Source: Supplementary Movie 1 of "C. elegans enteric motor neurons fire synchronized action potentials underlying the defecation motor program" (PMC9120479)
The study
The authors examine the electrical and calcium activity of two enteric motor neurons in C. elegans, AVL (cell body in the head) and DVB (cell body in the tail), and their part in the defecation motor program, a rhythmic behaviour of body muscle contractions and expulsion repeated about every 45 s.

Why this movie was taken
It records calcium in the gut and neurons of a freely moving wild-type worm (strain kyIs772, L3-L4 stage) while its behaviour is tracked. GCaMP6f (green, brighter when calcium rises) is expressed in the intestine, AVL, DVB and DVC (another tail neuron, included for comparison), and non-specifically in the pharynx. Single green channel, one panel, 20x objective; a moving stage compensates for the worm's movement. Recorded at 8 frames per second according to the methods and said to play in real time, with the beginning slightly cut. No clock, scale bar or labels are visible in the two frames seen; head-tail orientation is not stated.

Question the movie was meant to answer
Where and when does calcium change in the intestine and the labelled neurons, and how are these changes related in time to each other and to body movements?

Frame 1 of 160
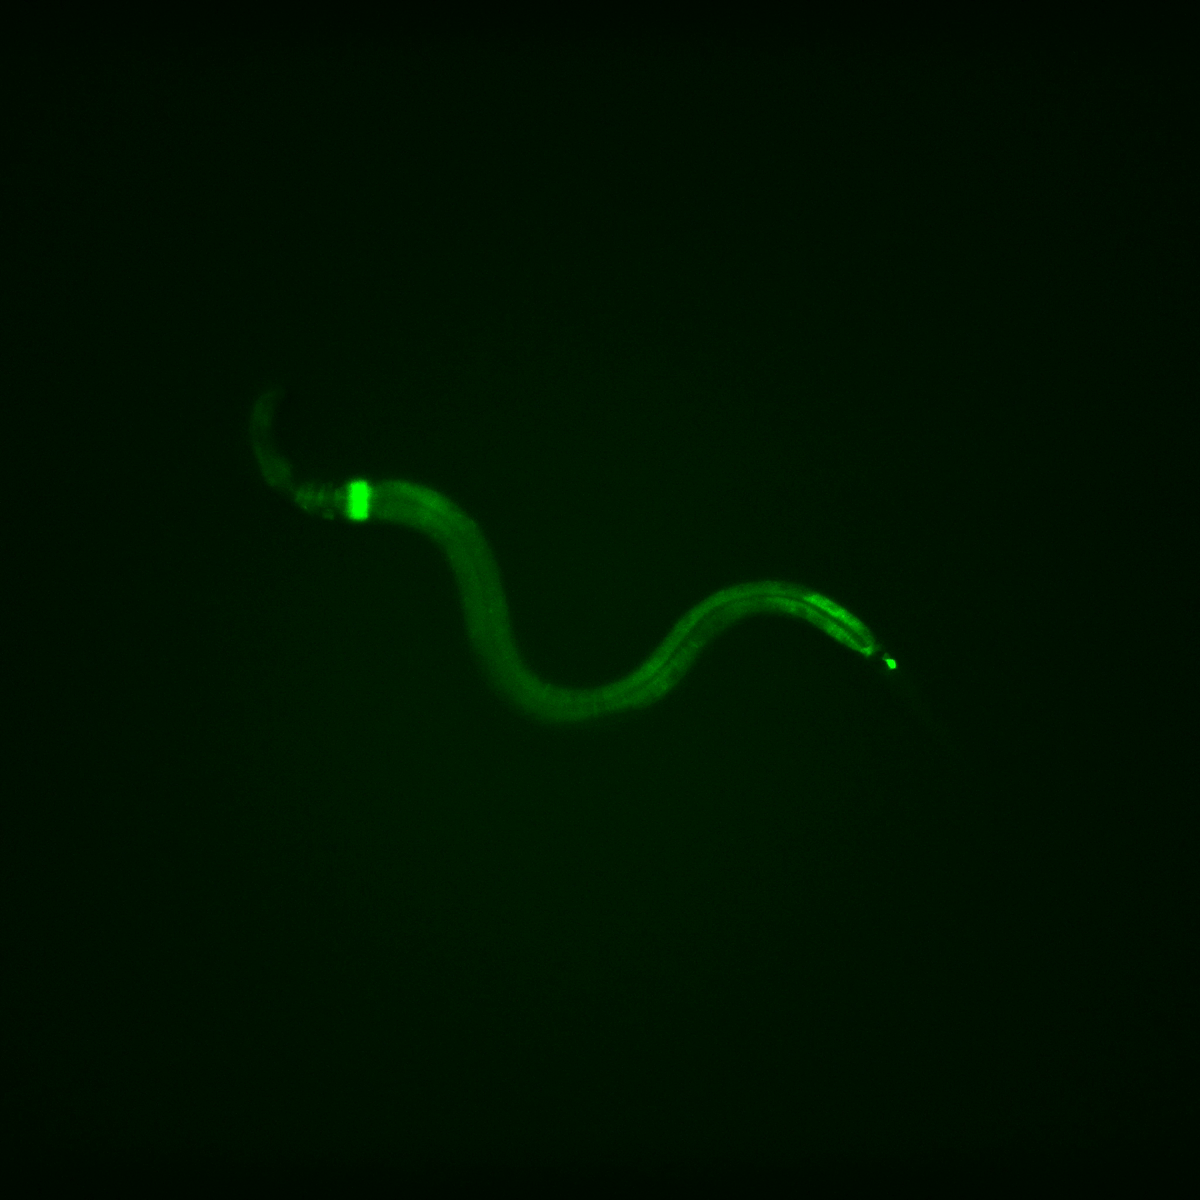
The gut and enteric motor neurons of this crawling worm form a rhythm generator and its output. In other work, IP3-receptor calcium oscillations in the intestine set the roughly 45-50 s rhythm, with each wave usually starting in the posterior cells and running forward; protons released from the gut trigger posterior body contraction [PMC9374441]. The peptide NLP-40 then activates AVL and DVB, which release GABA to drive enteric muscle contraction [PMC3784516], and AVL helps drive anterior contraction. The 8 images acquired per second are padded with repeats to 10 file frames, so 160 frames span about 16 s and can test the order of events in about one program, not its period.

The body holds a smooth sinusoidal crawling posture, with no obvious contraction. The dim, bulbed pharynx marks the head; directly behind its striped terminal bulb, a sharply bounded band of very bright GCaMP is probably the first intestinal ring. The mid-intestine is dim, while the posterior cells flanking the dark lumen are brighter, and bright spots beyond them fit DVB and/or DVC. A faint point at the edge of the terminal bulb could be AVL at rest. A wave could be starting posteriorly, but uneven reporter expression could produce the same pattern, and probably contributes to the anterior band. Only change over time can separate calcium from expression.

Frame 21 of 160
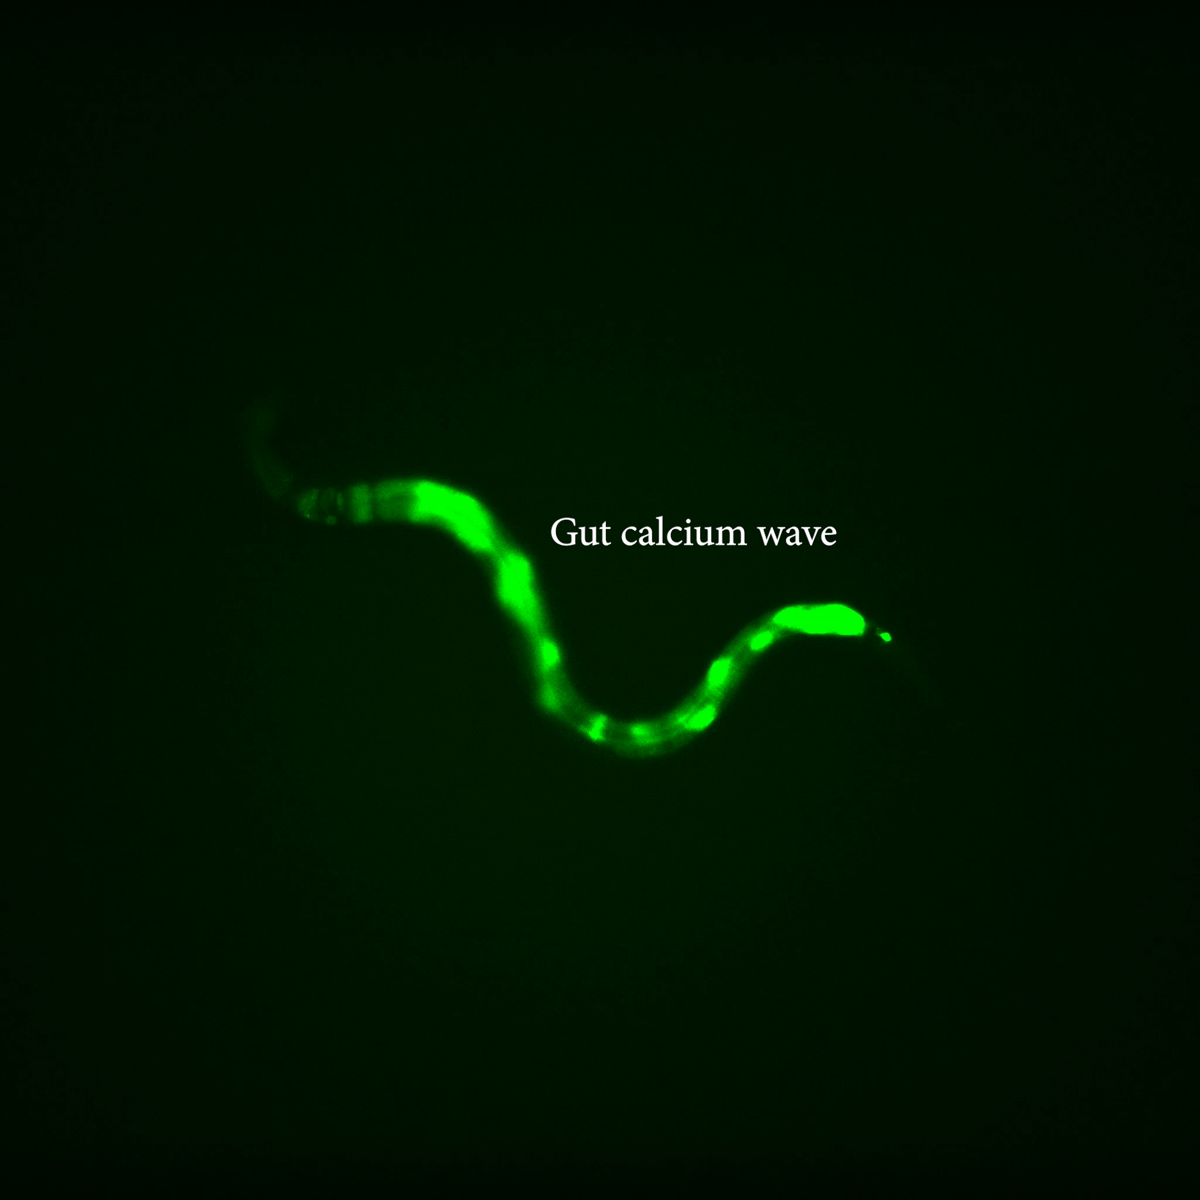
The intestine switches from near-resting calcium to a gut-wide rise, which the authors label a gut calcium wave. The wave starts in the anterior gut: a patch a little behind the first ring brightens from about 0.4 s and extends rearward over the next 1.5 s. The most posterior cells begin to brighten about 1 s after it, and within about 0.4 s they saturate while discrete patches light up almost together along the midgut. Release from IP3-receptor stores, coordinated through gap junctions, probably underlies this rise.

This is not the tail-to-head front described in other work; the authors' legend also places the start in the anterior gut. The separate posterior onset suggests a second site of release, with the midgut recruited from both ends. The first ring dims, flashes and dims again, so expression alone cannot explain its brightness; independent calcium transients fit better, though focus may contribute.

Meanwhile the worm crawls forward, its bends travelling tailward along the body. The tail neuron spots show no clear rise, the faint point where AVL should lie stays dim, and the ring-to-tail length is unchanged, so the gut response precedes any discernible neuronal response or contraction.

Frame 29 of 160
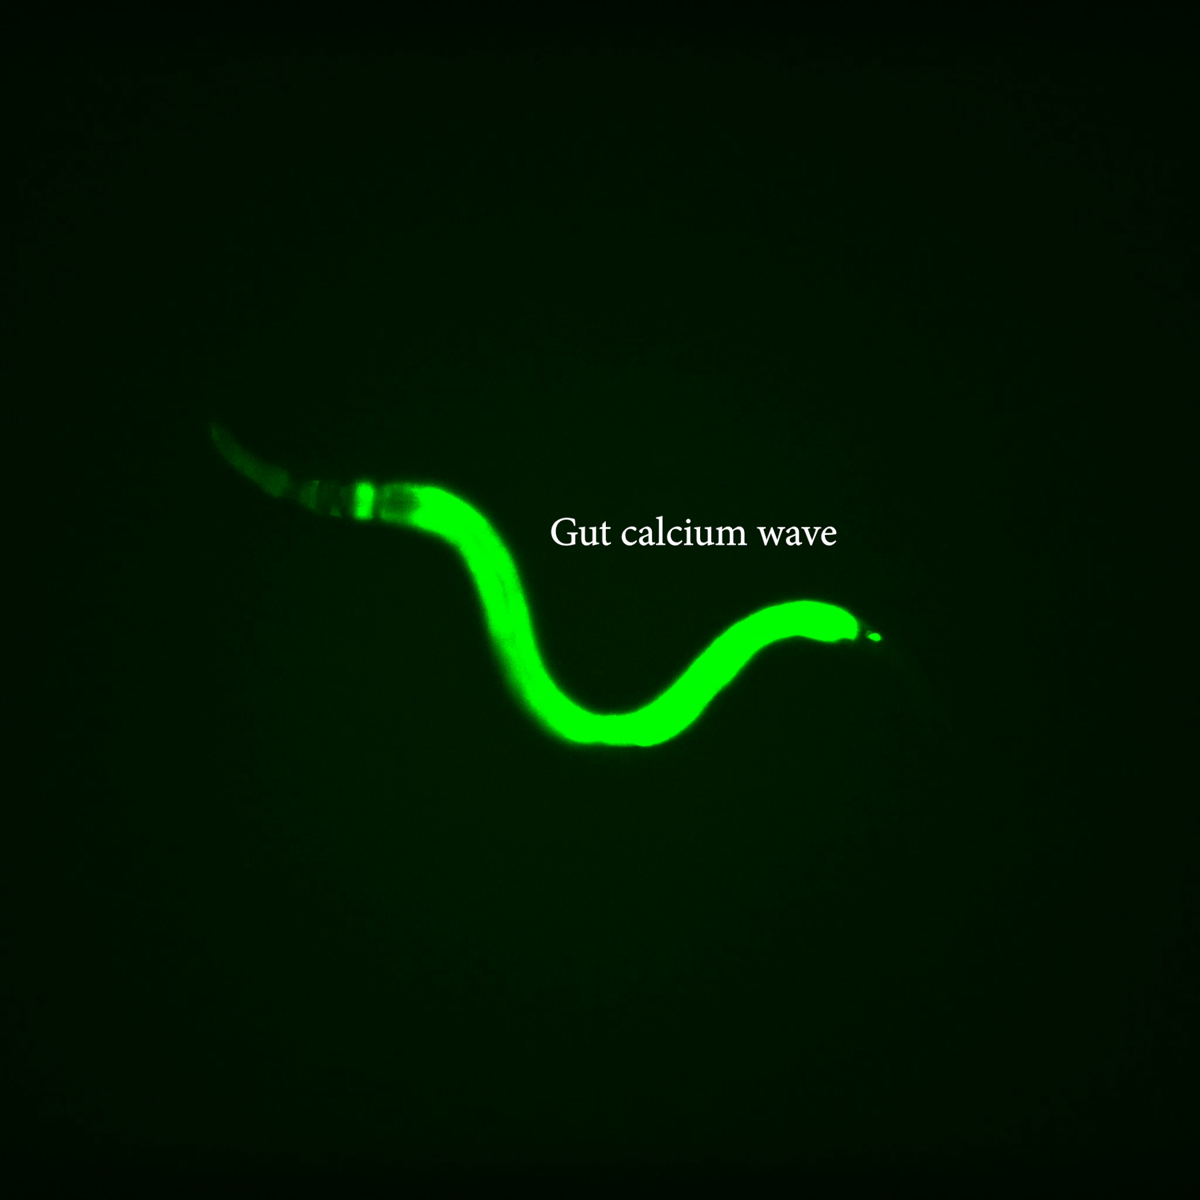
The intestinal wave reaches its full extent and the body begins its first motor step, the posterior contraction. The separate midgut patches give way to a continuous calcium rise in about 0.25 s, almost together along the midgut, so no front is resolvable. Gap-junction coupling and regenerative IP3-receptor release probably recruit the remaining cells. The reporter then stays saturated, concealing peak size and any early differences in decline.

The calcium rise stops short of the extreme anterior gut: a short segment behind the bright ring, probably the second gut ring, stays dim. The first ring itself fades, then brightens again just after the main gut has saturated, on its own timing.

From about the moment the gut saturates, the body between first ring and tail spot shortens by about 3-4% in roughly 0.5 s. The loss lies mainly in the posterior half, where the tail spot also draws closer to the gut end, and crawling stays forward until the shortening starts. This fits posterior body contraction, which in other work follows proton release from the posterior gut. The tail neuron spot shows no clear brightening and the faint AVL point stays dim, so gut and body wall lead visible neuronal activation.

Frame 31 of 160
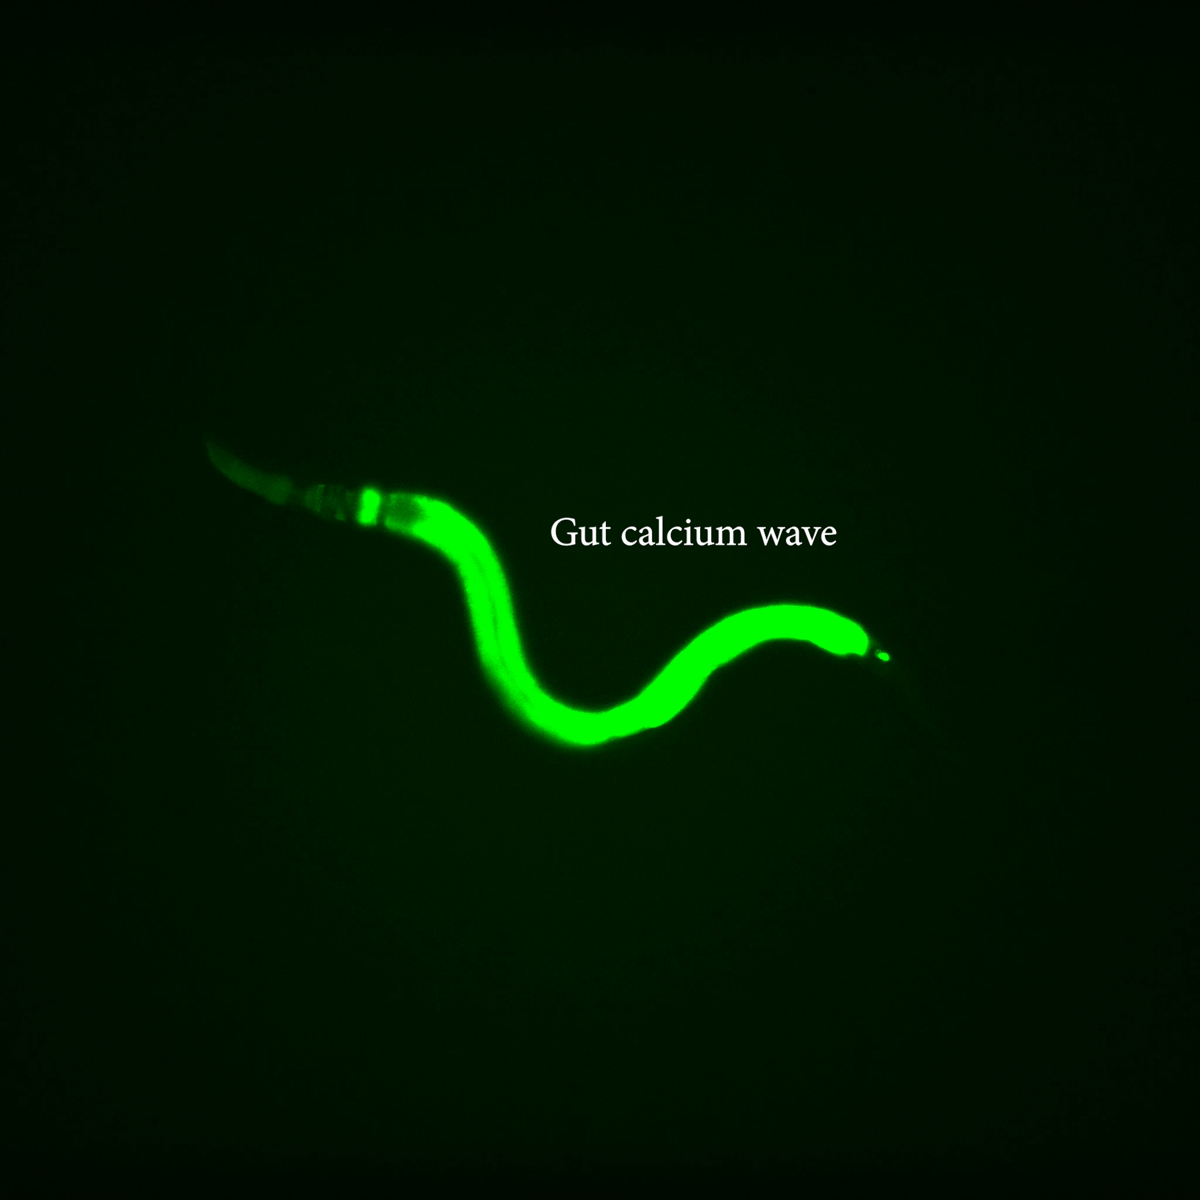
The gut remains in its high-calcium state, with no visible recovery or further spread: the main intestine stays saturated while the short segment behind the anterior ring stays dim. Cytosolic clearance by SERCA and other pumps has therefore not yet brought calcium down enough to see. The ring looks slightly fuller, which continues its late rise, but the change is small.

The body wall holds its posterior contraction while the worm reverses. The ring-to-tail length stays at its minimum, about 3-4% below its value before the wave, and the tail spot remains close to the gut end. Over the same 0.25 s the bends shift headward along the body by about 4% of its length, the opposite of the forward crawling that preceded the contraction. In other work, brief backward locomotion is common between posterior contraction and expulsion [PMC4657007], so the program may be steering the crawl here.

The tail spot shows no clear rise, and the faint AVL point stays dim. If NLP-40 is already being released, it has not produced a discernible neuronal response.

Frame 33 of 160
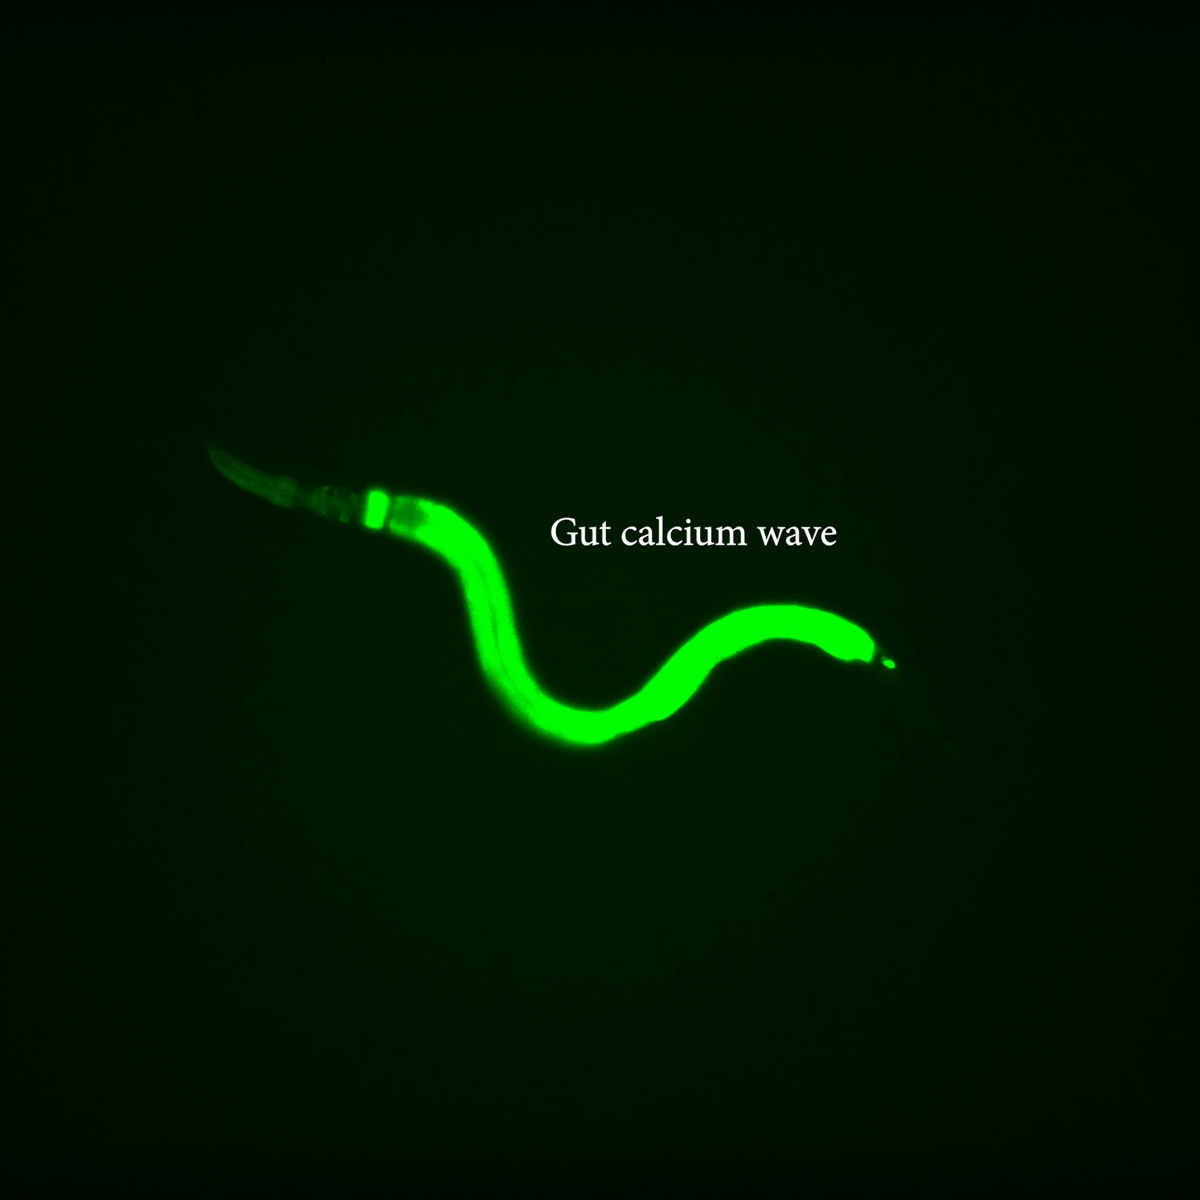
The gut stays in its high-calcium plateau while the posterior body holds its contraction and the locomotor muscles keep driving the worm backward. The head, anterior ring and tail spot all shift tailward along the body's path while the bends largely hold their place or move slightly headward. This second shift of body relative to bends strengthens the reversal reading, and unlike absolute position, it cannot be produced by stage motion alone. The movement appears only in the last frame step, so I would not calculate a speed from it.

The anterior ring looks broader and more evenly filled, extending its late rise, while the segment behind it begins to brighten only slightly. A slight change in focus could add to this.

The ring-to-tail length remains at its minimum, so the posterior contraction has not yet relaxed. The tail neuron spot does not brighten, and the faint AVL point stays dim: no neuronal response to the gut is evident yet.

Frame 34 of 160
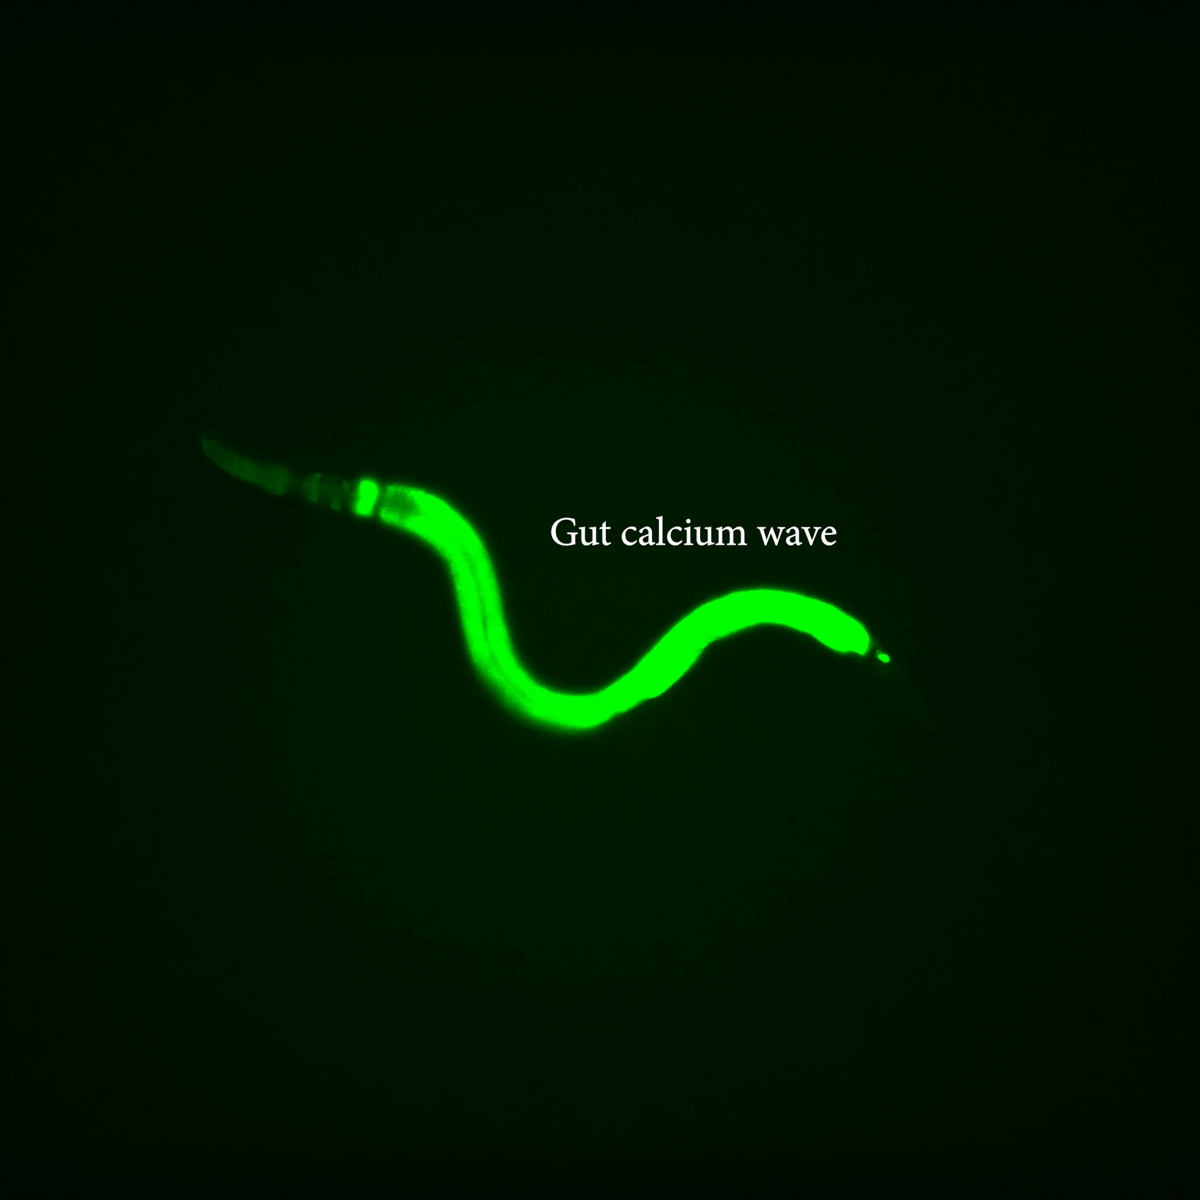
The gut holds its high-calcium plateau for another step of about 0.125 s. The main intestine remains saturated and the short segment behind the anterior ring stays comparatively dim, so there is still no visible recovery. The ring looks no fuller, and perhaps slightly less even, so the continued gain I described in the last note was probably frame-to-frame variation or focus.

The body-wall muscles keep shifting the bends headward relative to the body. The whole worm moves slightly in the field, possibly through stage motion, but the midbody and posterior bends move farther than the head or tail. This again fits a backward-crawling wave.

The posterior contraction is still largely in place, with the tail spot close to the gut end and the body near its shortest. The spot does not brighten and the faint AVL point stays dim, so the delay between gut calcium and any discernible neuronal response simply lengthens.

